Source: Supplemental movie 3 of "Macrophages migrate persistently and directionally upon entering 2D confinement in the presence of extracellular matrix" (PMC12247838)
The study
The authors load mouse bone marrow-derived macrophages into wells punched in a 1% agarose gel in a glass-bottom dish and film cells that crawl under the gel, a confined space. They test how entering confinement, fibronectin (an extracellular matrix protein) and the Arp2/3 complex affect migration.

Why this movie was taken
It is the condition with an even fibronectin coating. The glass was pre-coated with 10 µg/mL fibronectin and the centre well held only medium, so no fibronectin gradient was applied. The cells were not given tamoxifen or inhibitor as far as stated (functionally wild type). The view is Zone 2, the field next to the one at the cell-well edge, on the (+) side, which faces the centre well. Single grey panel, transmitted light (relief contrast, 20x), no fluorescence shown. One image every 10 min for 16 h; many file frames are repeats. No clock; scale bar 100 µm. Not stated: whether the cell well is the close (1.25 mm) or far (2.5 mm) one. Well positions are not labelled.

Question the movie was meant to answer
How do macrophages move under agarose when the glass is evenly coated with fibronectin?

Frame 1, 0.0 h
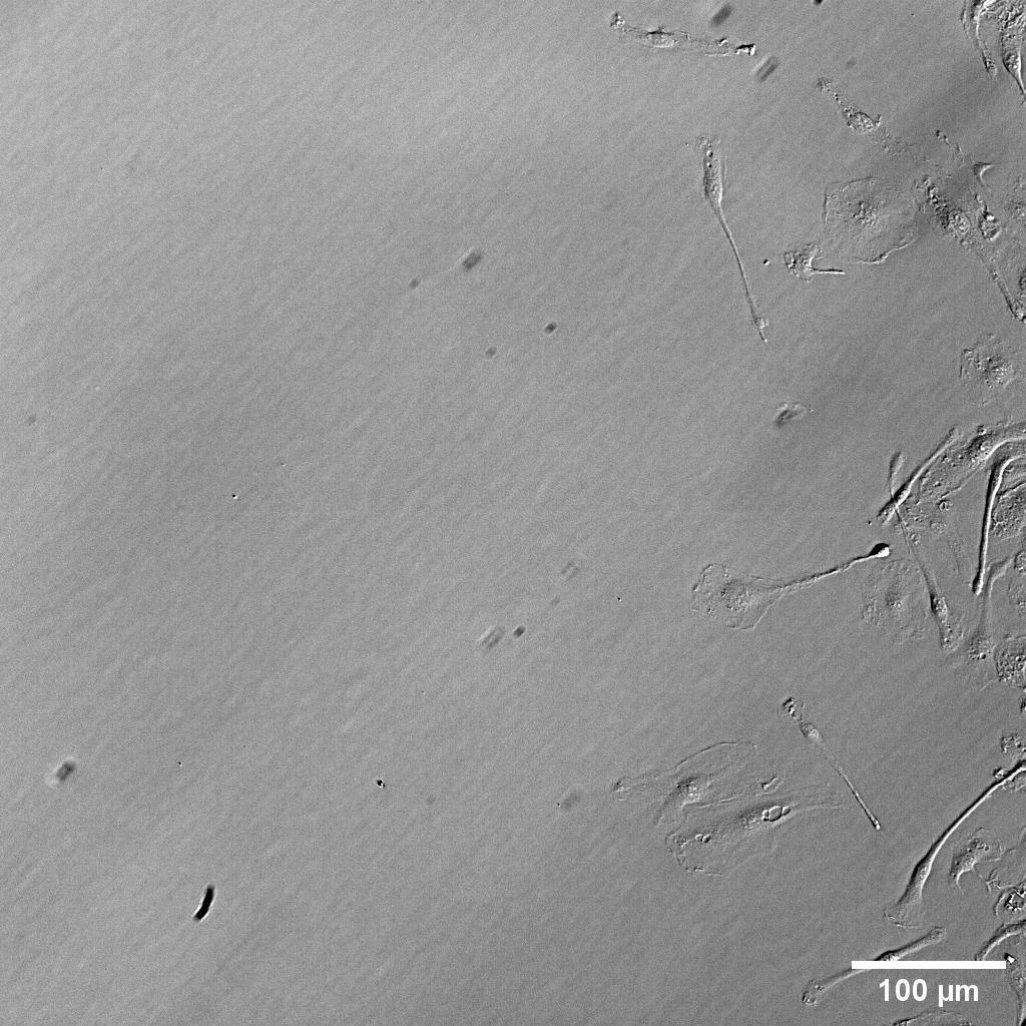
These are bone marrow-derived macrophages that have crept beneath agarose and now crawl between gel and fibronectin-coated glass. A macrophage normally advances by polymerising actin at its front, where Arp2/3 branches filaments to push out a broad lamellipodium. Integrins grip the fibronectin, and myosin II contraction pulls the rear free. The gel presses on the cells, so they must also wedge it up or squeeze through. Because fibronectin is uniform here, adhesion is available in every direction and no applied gradient should steer them. The movie therefore tests how far, and in what direction, they move on an even substrate under confinement.

Invasion is already under way: macrophages crowd one side, presumably toward their loading well, while a sparse vanguard borders empty territory. Shapes are mixed. Some cells are spread into thin, nearly round sheets with no obvious front. Others are spindles stretched beyond 100 µm. One leading cell is clearly polarised, with a ruffled fan facing the open space and a long tail ending in a thick bulb, which suggests that its rear is still anchored and retracting slowly. A spread cell in the lower pair holds large vacuoles, possibly macropinosomes. Direction and speed cannot be judged from one frame.

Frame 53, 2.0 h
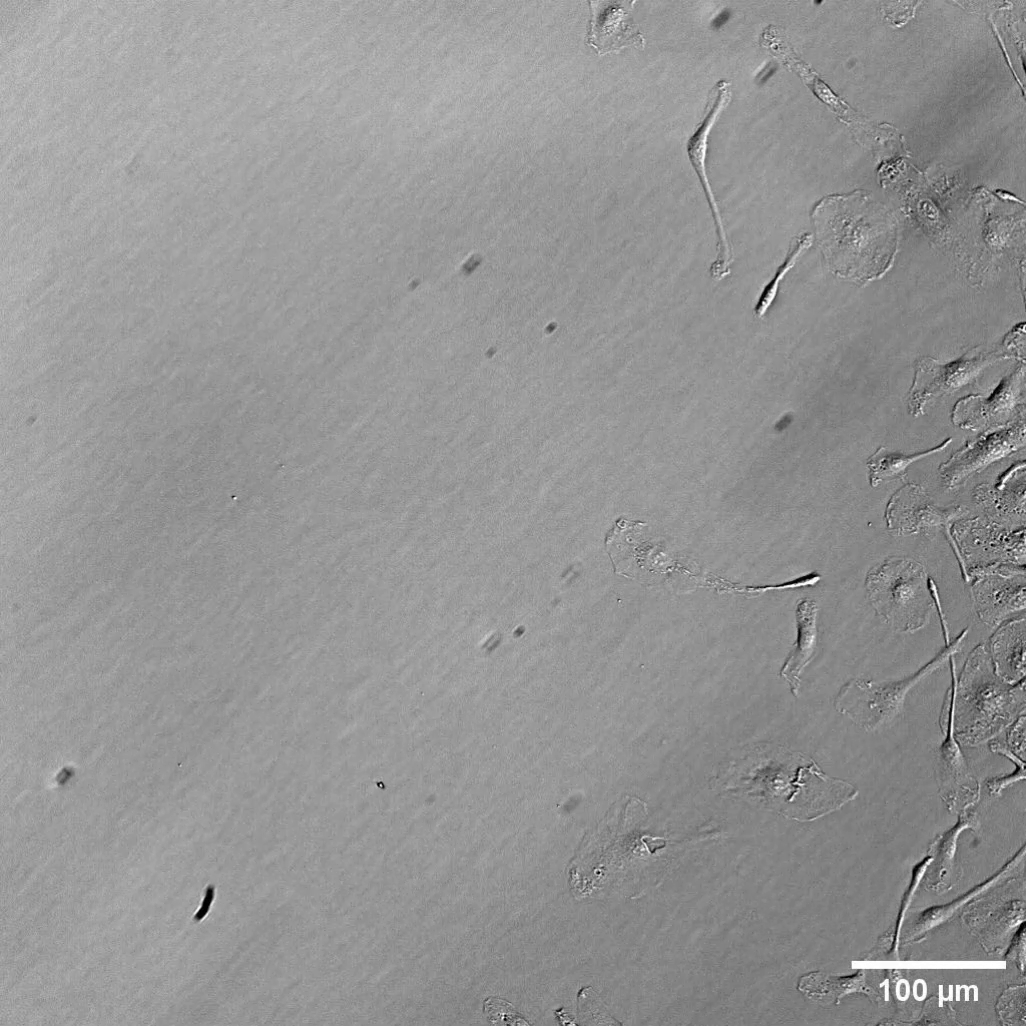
Polarised macrophages migrate while unpolarised ones stay put, so on this uniform fibronectin, movement seems limited by keeping a front rather than by finding grip. The leading cell pushes its ruffled lamellipodium about 55 µm into open space (roughly 0.5 µm/min), and its bulbous tail follows by about 45 µm, sliding gradually. This supports slow rear release: adhesions probably let go piecemeal under myosin II tension as the front pulls ahead. The round sheets beside the crowd barely shift, probably because protrusion all around the edge cancels out.

Directions differ between neighbours. The lower pair separates: one cell advances outward by about 60 µm, while the other pulls in its outward process, spreads into a sheet and ends nearer the crowd. A long spindle travels mostly along the invasion border, and a smaller one draws in its tail and briefly branches, perhaps as fronts compete. More cells appear at the crowded side, but two hours cannot establish an overall bias.

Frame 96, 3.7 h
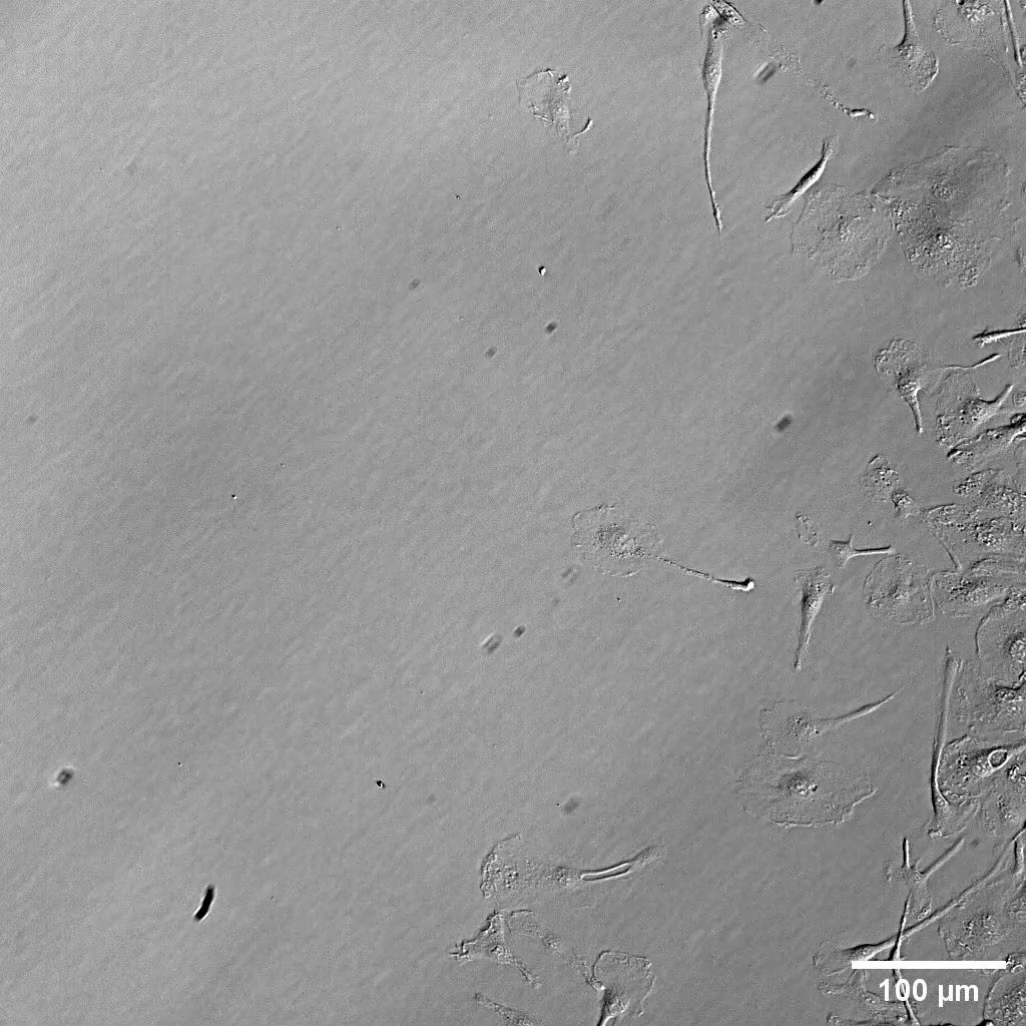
Persistent polarity now looks like the key to outward progress on this even coating: a cell needs one front that lasts, not just an elongated shape. The lower pioneer keeps its fan toward open space and gains about 60 µm (near 0.6 µm/min), drawing its broad rear into a thick, straight tail. By contrast, the short spindle behind the leading cell fans at one end by 2.2 h, opens the opposite end at 2.5 h and again around 3.0–3.3 h, then narrows that second end to a tail by 3.7 h. It gains almost no ground, probably because actin assembly and myosin contraction keep swapping ends.

The leading cell's front slows to about 0.2 µm/min while its bulb slides 45 µm, so the cell shortens; rear release is now catching up. A tailed follower advances until its lamella meets the large spread cell, which, like the round sheet by the crowd, hardly moves. The long spindle and its smaller neighbour travel along the border, and other macrophages enter beside the lower pioneer, so not every arrival comes through the crowd. Open-side gains are evident, but headings remain mixed.

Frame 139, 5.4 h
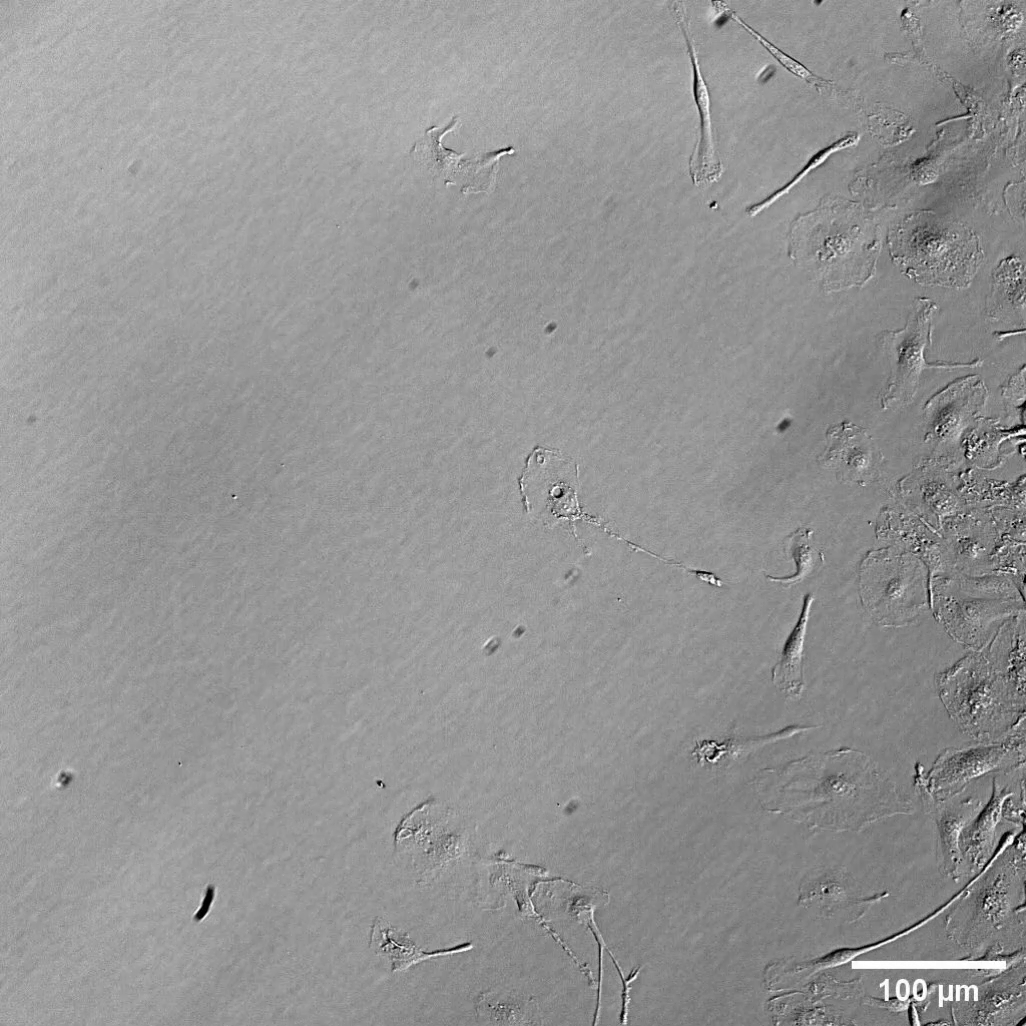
The most outward macrophages keep gaining ground, and the difference again lies in keeping a front. The lower pioneer advances another 60 µm (still about 0.6 µm/min) and draws in its long tail. The cell beneath it moves a similar distance and forms a single fan and tail. The leading cell's front veers from its old path and covers about 45 µm, but its bulb slides only about 20 µm, so the tail stretches: protrusion is outpacing rear release again.

Near the crowd, polarity is less stable. The short spindle switches its fan between ends before settling on the far one, and a small neighbour wanders outward and back, ending hooked. Another cell pulls its long tail free, then spreads into a round sheet, so releasing the rear does not by itself sustain a front.

The tailed follower slips past the large spread cell, so contact was no lasting barrier. Its front works in pulses: it bunches into dense ruffles by about 4.8 h, re-spreads at 5.0 h and bunches again at 5.4 h, yet the cell keeps advancing. The large spread cell is not quite stationary: its body drifts about 20 µm toward the crowd.

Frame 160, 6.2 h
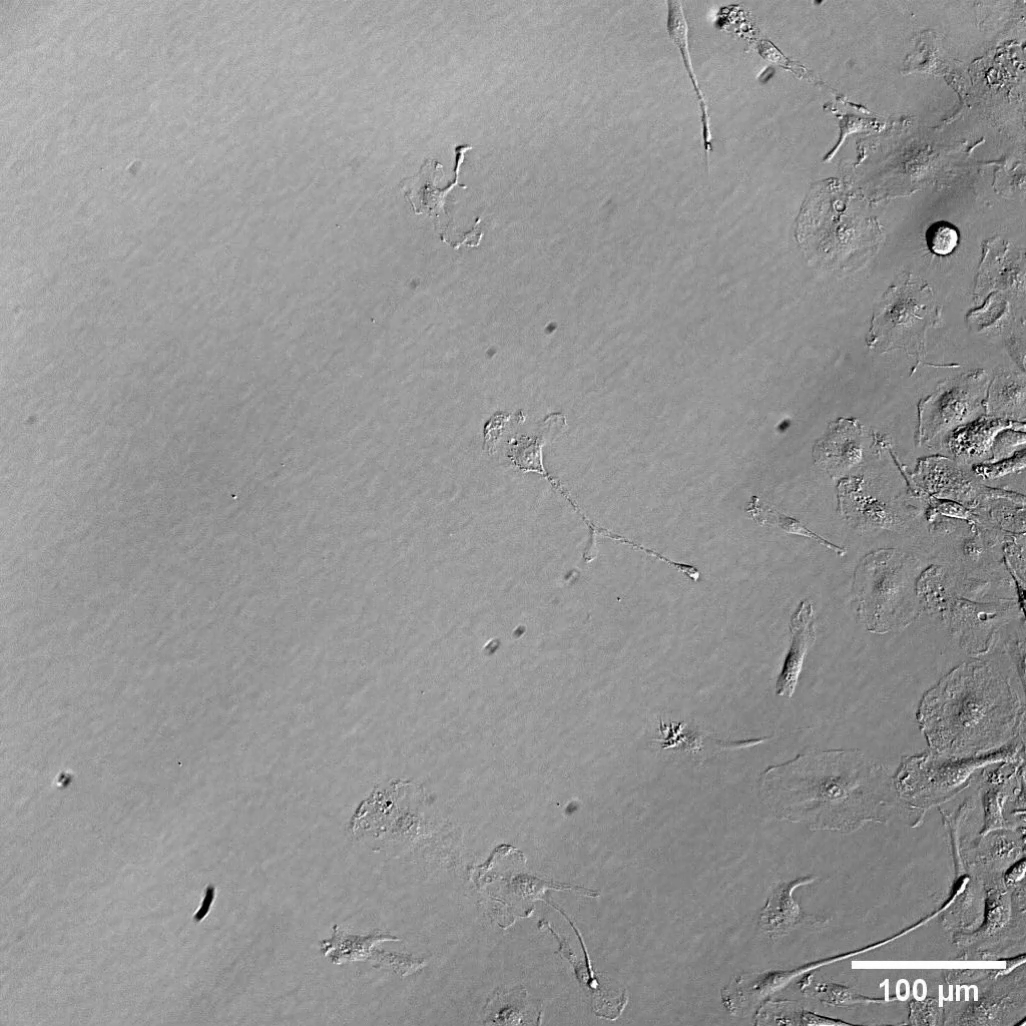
One macrophage beside the crowd abruptly gives up its grip: a flat sheet about 60 µm wide begins drawing in its margin, then within roughly 10–20 min rounds into a compact, highly refractile sphere about 20 µm across. This is probably mitotic rounding, with cortical tension rising as adhesions dissolve, but detachment or death is possible; only division would settle it.

Fronts that persist still gain ground. The lower pioneer and the cell beneath it each advance about 30 µm (near 0.6 µm/min), the tailed follower about 20 µm. The pioneer also captures a particle that had lain still until its front arrived: by 6.0 h the particle has jumped about 14 µm inward. Engulfment is not shown, though confinement raises phagocytosis in microglia-like cells (PMC12486203). The leading cell's fan divides into two lobes and moves about 30 µm, but its bulb slides only about 10 µm and its tail stays bent at a side branch, probably a second anchor point.

Elsewhere, polarity is reset. The upper long spindle narrows its former broad end into a tail and moves the other way, and the hooked cell by the crowd turns a new front outward. Another cell there pulls away from a forked tail, apparently leaving a thin remnant behind, so firm rear adhesion may be resolved by tearing.

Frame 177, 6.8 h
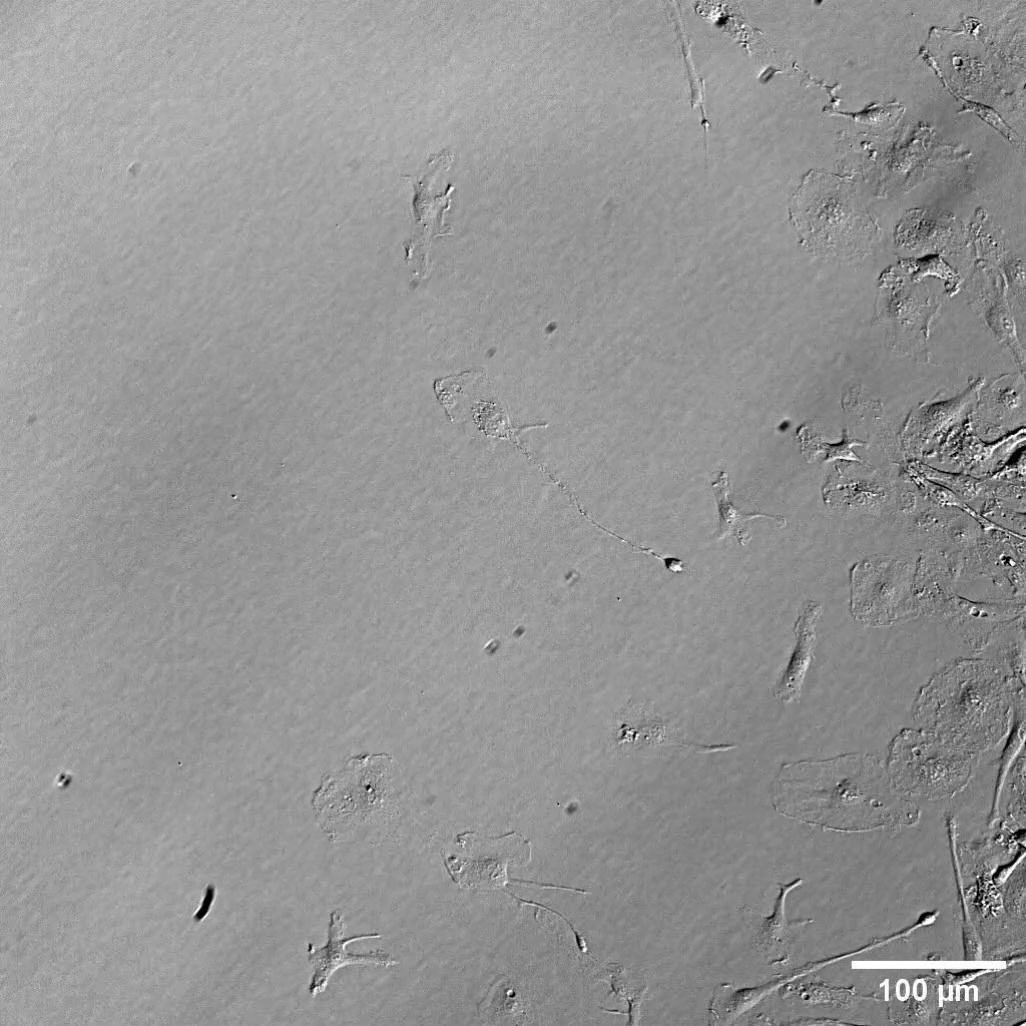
The rounded macrophage beside the crowd was in mitosis, which settles the earlier doubt. Within about 10 min its sphere pinches into two lobes as the actomyosin ring constricts, with short spikes around it that are probably retraction fibres still gripping the fibronectin. One apparent daughter flattens within the next 10 min; the other stays spherical a little longer, then spreads into an arched shape. The population is therefore growing as it invades.

The leading cell resolves its two competing lobes: the outward one becomes the sole fan and gains about 40 µm (near 1 µm/min), while the other shrinks to a spike. The tail's side branch lets go early and the tail straightens, supporting a second anchor. The bulb, however, slides only about 15 µm.

The lower pioneer and tailed follower each gain about 30 µm, and the pioneer carries its captured particle along. By contrast, the lowest outer cell splits into several arms and the hooked cell becomes T-shaped; both make little headway, consistent with competing fronts.

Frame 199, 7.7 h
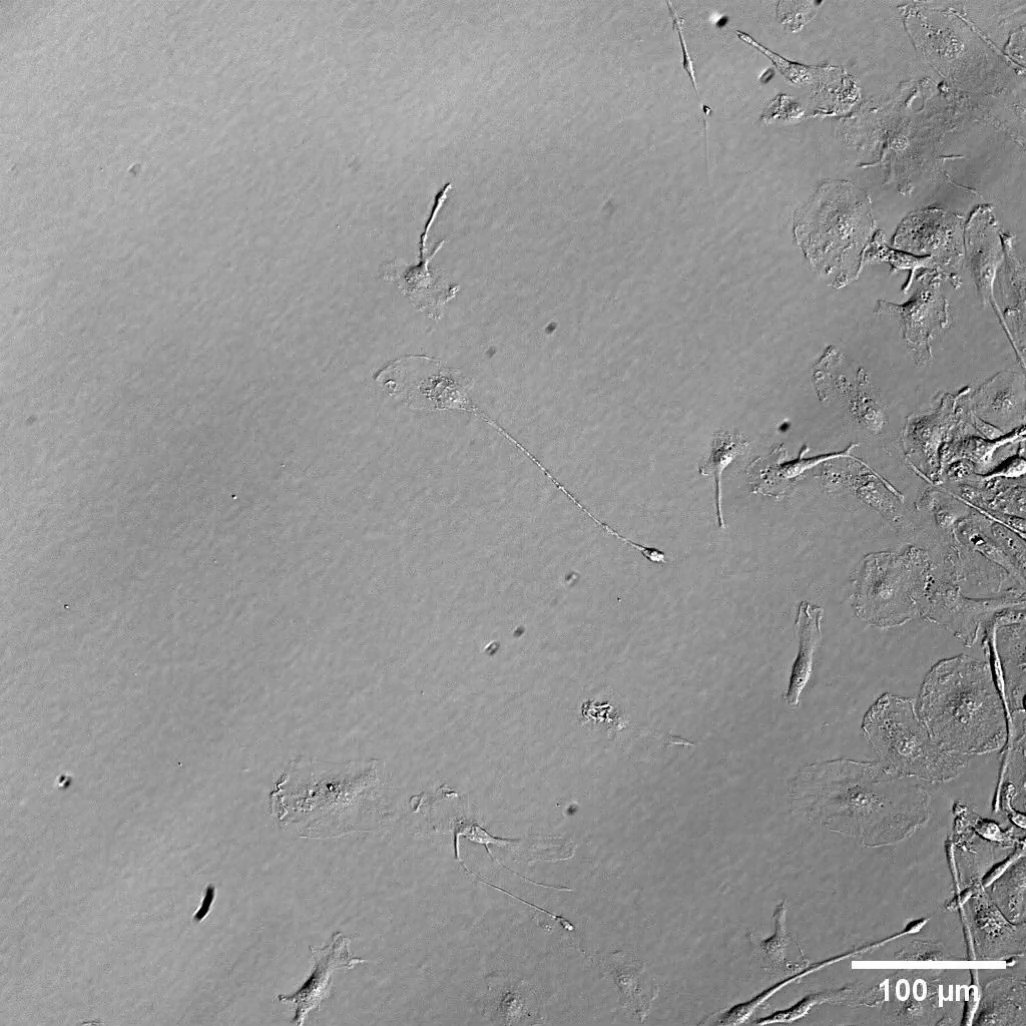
Several macrophages now resolve competing fronts, which supports the view that one surviving front, rather than grip alone, sets net travel here. The T-shaped, formerly hooked cell absorbs its side arm by about 7.2 h, straightens with both ends broad, then within about 20 min makes one end a fan and the other a thin tail; its body moves about 35 µm, but along the border. The upper outer cell likewise narrows one end into a tail and fans at the other, and the many-armed lowest cell reduces to an elongated body. Myosin II contraction probably pulls in losing protrusions as actin assembly concentrates at the winner.

The short spindle is the counterexample: its broad end switches back and forth within 50 min and it goes almost nowhere. Among established movers, the leading cell gains about 40 µm (near 0.8 µm/min) while its bulb slides only about 13 µm, so rear release still lags. The lower pioneer and tailed follower each gain about 25 µm, and the follower's tail keeps pace.

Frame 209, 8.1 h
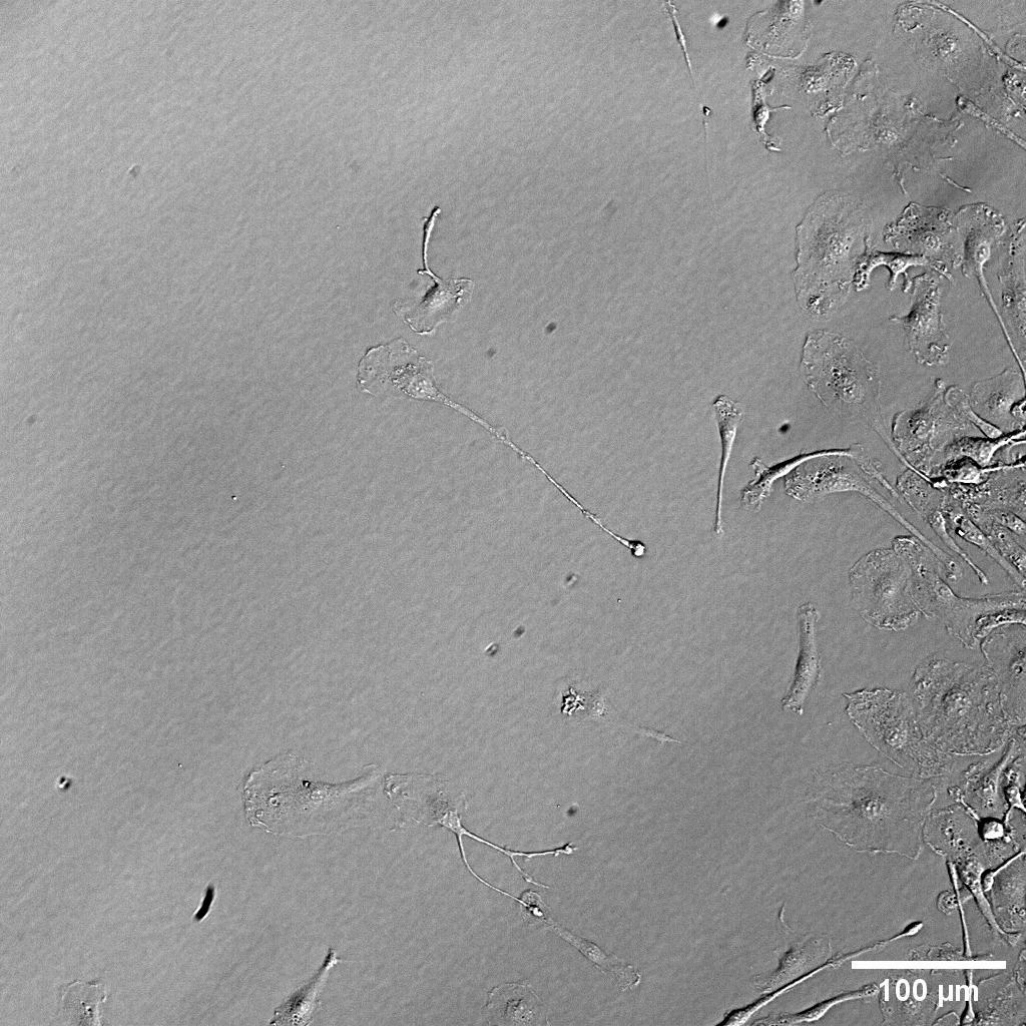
Rear release now sets how these macrophages move, and it can be gradual or sudden. The leading cell's front slows to about 11 µm in roughly 30 min (0.4 µm/min), while its bulb slides about 13 µm and rounds up, so the rear is finally keeping pace. At the crowd, by contrast, a long spindle pulls in one end by about 55 µm within 10 min, as expected if adhesions holding stored myosin II tension failed together. A refractile sphere now sits nearby, but division is not shown.

The lower pioneer holds about 0.6 µm/min. Behind it, the multi-tailed cell advances as its broad trailing sheet collapses into a second tail, and a newcomer stretches up to the bulb of the first, perhaps by chance.

The formerly hooked cell, now rod-like, absorbs its last side spike and extends about 23 µm along the border, with its tail end fixed. A crowd-edge cell gathers into an outward front with a long tail, whereas another nearby flattens into a round sheet.

